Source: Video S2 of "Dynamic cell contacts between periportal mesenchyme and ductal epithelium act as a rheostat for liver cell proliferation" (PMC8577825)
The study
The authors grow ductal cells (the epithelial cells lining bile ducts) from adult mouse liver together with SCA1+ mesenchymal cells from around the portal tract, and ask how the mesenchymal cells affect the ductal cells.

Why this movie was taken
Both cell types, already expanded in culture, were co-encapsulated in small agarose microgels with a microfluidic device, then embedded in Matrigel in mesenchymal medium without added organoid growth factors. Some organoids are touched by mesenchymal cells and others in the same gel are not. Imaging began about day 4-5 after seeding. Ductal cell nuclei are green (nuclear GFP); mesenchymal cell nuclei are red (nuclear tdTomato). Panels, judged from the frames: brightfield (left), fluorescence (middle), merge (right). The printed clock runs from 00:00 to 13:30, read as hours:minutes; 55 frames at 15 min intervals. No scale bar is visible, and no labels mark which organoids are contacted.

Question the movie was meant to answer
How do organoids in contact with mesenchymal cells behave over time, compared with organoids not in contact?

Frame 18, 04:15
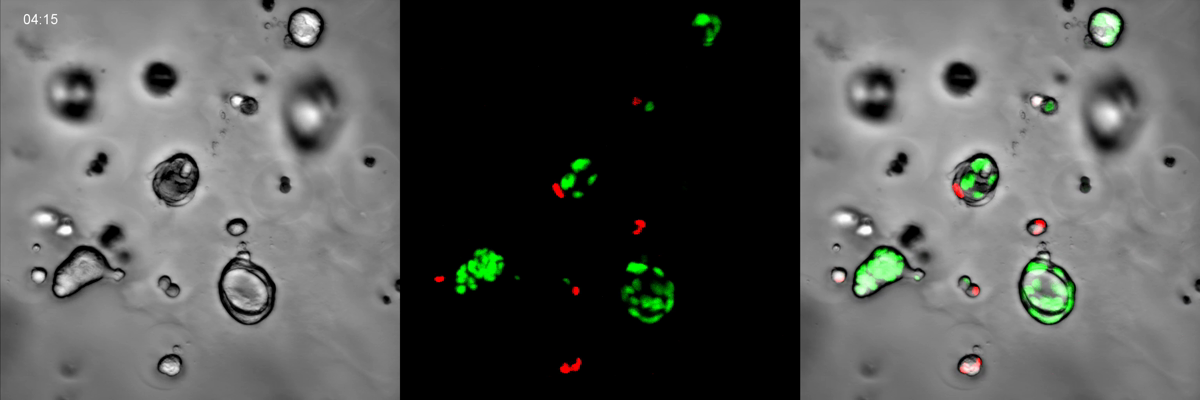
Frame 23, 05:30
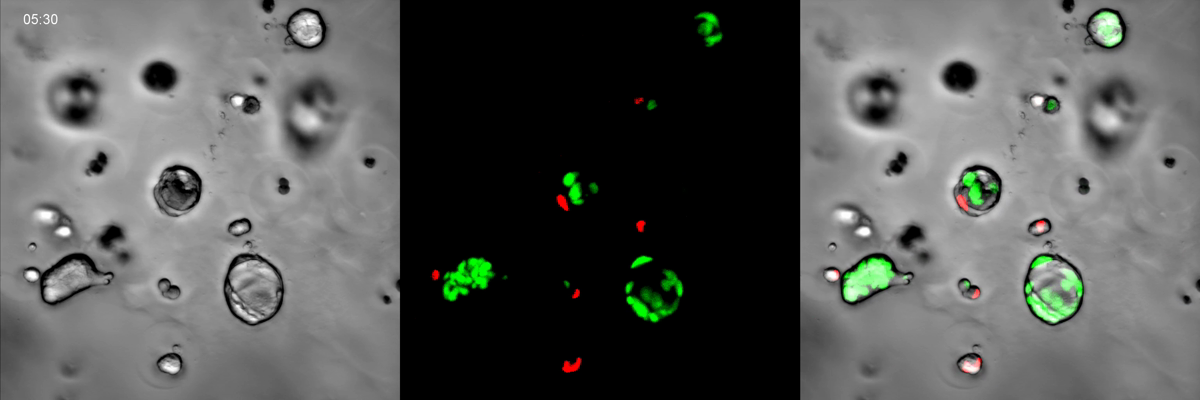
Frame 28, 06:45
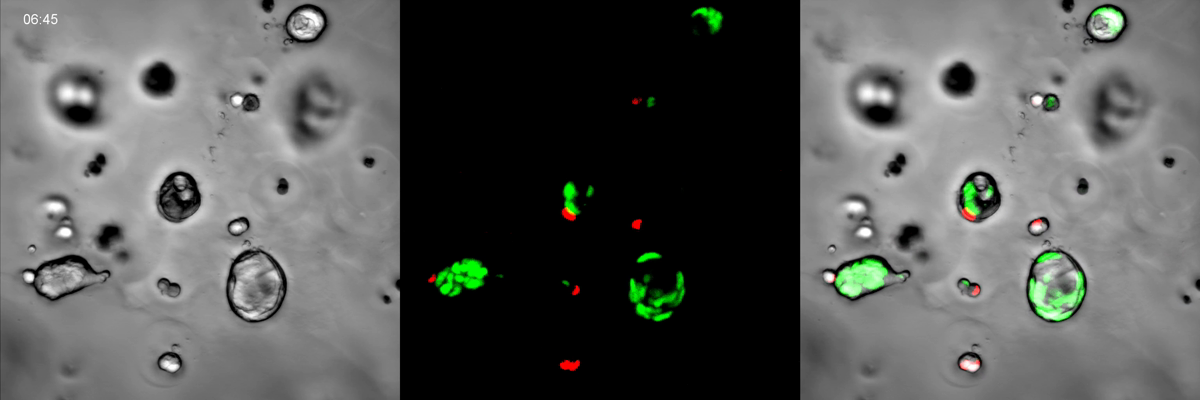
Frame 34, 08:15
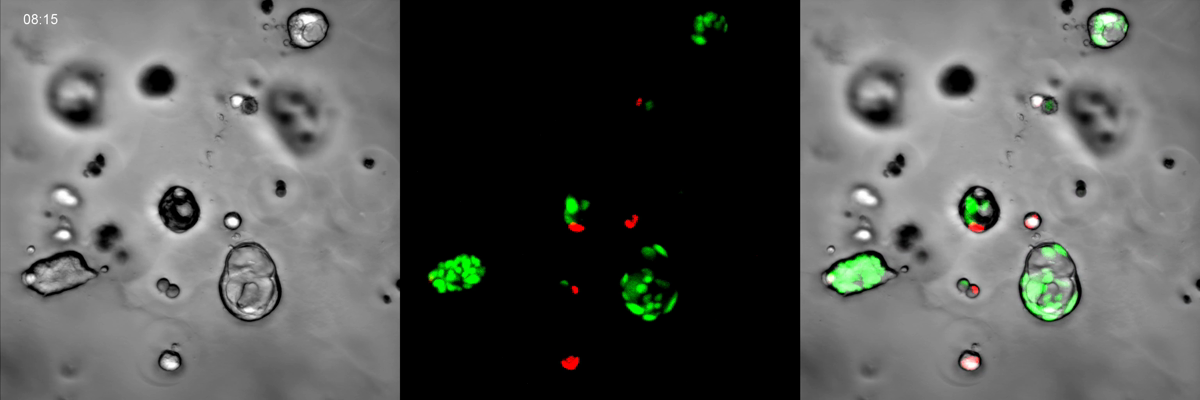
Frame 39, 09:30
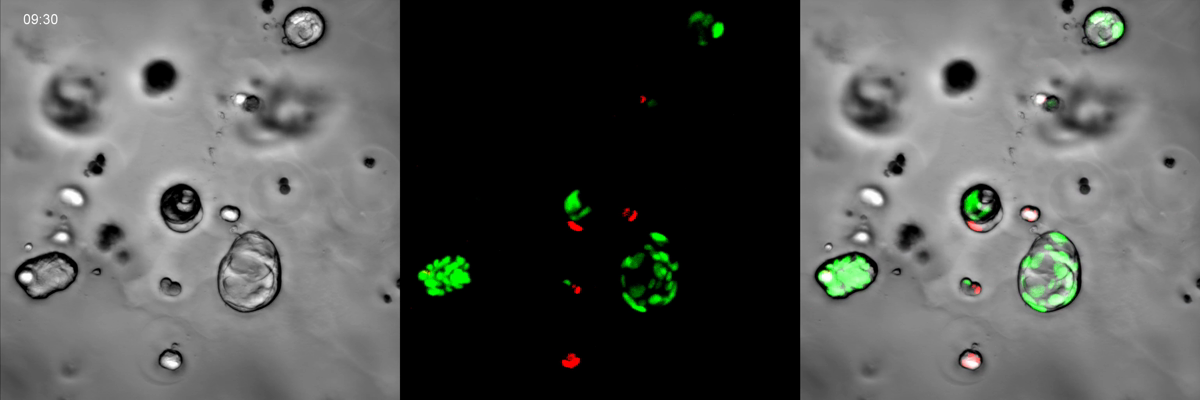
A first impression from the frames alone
Ductal nuclei stay bright for about 5 h after the collapse, then degrade: mechanical failure seems to precede ductal loss. Seen: the cyst deflates between 03:45 and 04:00. About four to five ductal nuclei remain visible, and they look rounder and brighter than before. They stay bright until about 09:30, then blur and dim by 10:00-10:30 as the body becomes a dark refractile sphere. Known: detachment and loss of polarity can kill epithelial cells with a delay of hours. Inference: the collapse is probably not caused by prior death of these cells. Contact may instead destabilise the wall, with ductal loss following as a consequence. This separates two steps that the result 'collapse' merges. Cells out of the focal plane could have died earlier.

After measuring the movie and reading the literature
Organoid collapses hours before its nuclei fade
In the two mouse bile-duct organoids filmed collapsing while touched by mesenchymal cells, the visible duct-cell nuclei kept their fluorescence for roughly three to four hours before fading, but whether the cells were still healthy at the collapse, and whether the collapse killed them, was not tested.

What these movies cannot test comes first: there is no death marker and no z-stack, so neither the health of the cells at collapse nor the cause of their later fading is shown. What can be seen is an order of events, in 2 of 2 contacted organoids that collapse.

In this movie the cyst's outlined area falls 65% between 03:45 and 04:00, with no stage jump or repeated frame. About four bright ductal nuclei remain. Their summed GFP is level until about 06:15, falls below 90% at 07:00 and 75% at 07:45 whatever threshold is used, recovers to about 80% at 09:45, and ends near 40%. The first reader's order is right, but 'bright for about 5 h' should be about 3 h, and the rebound shows that position or focus adds to the fade.

In mmc8 a many-celled contacted organoid shrinks at 03:15-04:00, holds its GFP until about 07:15 and falls to 48% by 09:45, while green nuclei elsewhere stay at 92-102%. Red signal beside it also drops, to 69%, so part of that fall may be optical. The one uncontacted movie shows 20 h of growth.

The rule is not general for contact. In this movie a third, non-cystic cluster is overlapped by a red nucleus from 06:45 and keeps its GFP to 11:15. In Fig 5E most contacted organoids hold a ductal cell number near their start.

The biological reading, that mechanical failure comes before death, remains open. Nuclear GFP can persist in a cell already committed to die. The cyst carried debris and blisters from the first frame, and fixed co-cultures show caspase-3 rising with mesenchymal dose (Fig 6H). A few dying wall cells could have opened the cyst. The authors themselves speculate on mechanical force. Both collapses fall at a similar clock time; a shared trigger is unlikely but not excluded.

The source paper reports collapse and apoptosis; in Figs 5, 6, S5 and S6 and the text read, their order is not given. The nearest paper, PMC7903752, already describes degenerating nuclear-reporter organoids that shrink and then show nuclear condensation and fading, and sudden collapse with re-expansion. This is a new case of that kind; the addition is a lag of about 3-4 h in two contacted organoids. A live caspase reporter with full stacks would decide whether collapse comes before commitment to death.

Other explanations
1) Early apoptosis of a few wall cells opens the cyst, the rest fade later. FOR: cleaved caspase-3 rises with Msc:DC ratio, to nearly 60% above 0.5:1 (Fig 6H); early debris. AGAINST: no visible nucleus fades before 03:45 in a way separable from leaving the plane. Likelihood 0.45; not excluded.
2) Dimming only from defocus or shielding by the dark sphere. FOR: rebound in main; nearby red in mmc8 falls to 69%; lower part of the mmc8 body blurs. AGAINST: attached red nucleus in main stays bright; in mmc8 green falls further than nearby red, and both upper and lower halves end at 48%. Sole cause 0.25; contributor likely.
3) Cyst rupture independent of mesenchyme. FOR: inflate-then-collapse cycles in organoids, especially small ones (PMC7903752). AGAINST: those re-expand; here only a small clear blister beside the red nucleus appears at 09:15; the uncontacted movie shows none (one organoid). Likelihood as trigger 0.3 (overlaps with 1).
4) Shared disturbance: both collapses fall near clock 03:15-04:00. AGAINST: no stage shift; neighbours do not collapse. Session identity unknown. 0.1.
5) Bleaching: rejected as main cause.

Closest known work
PMC7903752 (opened), nearest: live imaging of organoids including Rosa26-nTnG mouse pancreas organoids; sudden collapse then re-expansion, and separately degeneration as shrinking 'followed by nuclear condensation and fading of the nuclei signal'. Same sequence. Differs: no mesenchyme; degeneration after about 100 h without medium change; no lag found in the passages read. Left as new: a measured lag of about 3-4 h between abrupt collapse and fading, in two contacted organoids.
PMC8577825 (source, opened): collapse and apoptosis reported, order not.
PMC10251150 (opened at keyword passages): collapse or lack of growth expected at higher ratios; no order found.
PMC10805323 (opened at keyword passages): fibroblast contractility folds mammary epithelium; no collapse-then-death sequence found.
PMC8688721 (not opened; abstract): necroptosis in cholangiocyte organoids.

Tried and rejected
Bleaching; duplicated frames or stage jump; first fixed window clipped the collapsed body, replaced; threshold sensitivity tested, start of fading stable within 15 min, though the 60% crossing in main varies from 08:45 to 10:15; separating the nucleus beside the red one is confounded when the mesenchymal cell moves off on a blister; pre-collapse GFP dip at 02:15-03:00 uninterpretable because nuclei leave the plane; mmc8 brightfield area uninformative (flat near 10000 px) because the outline merges with blebs and shed material, so GFP footprint was used. Searches found no study timing collapse against death under mesenchymal contact.

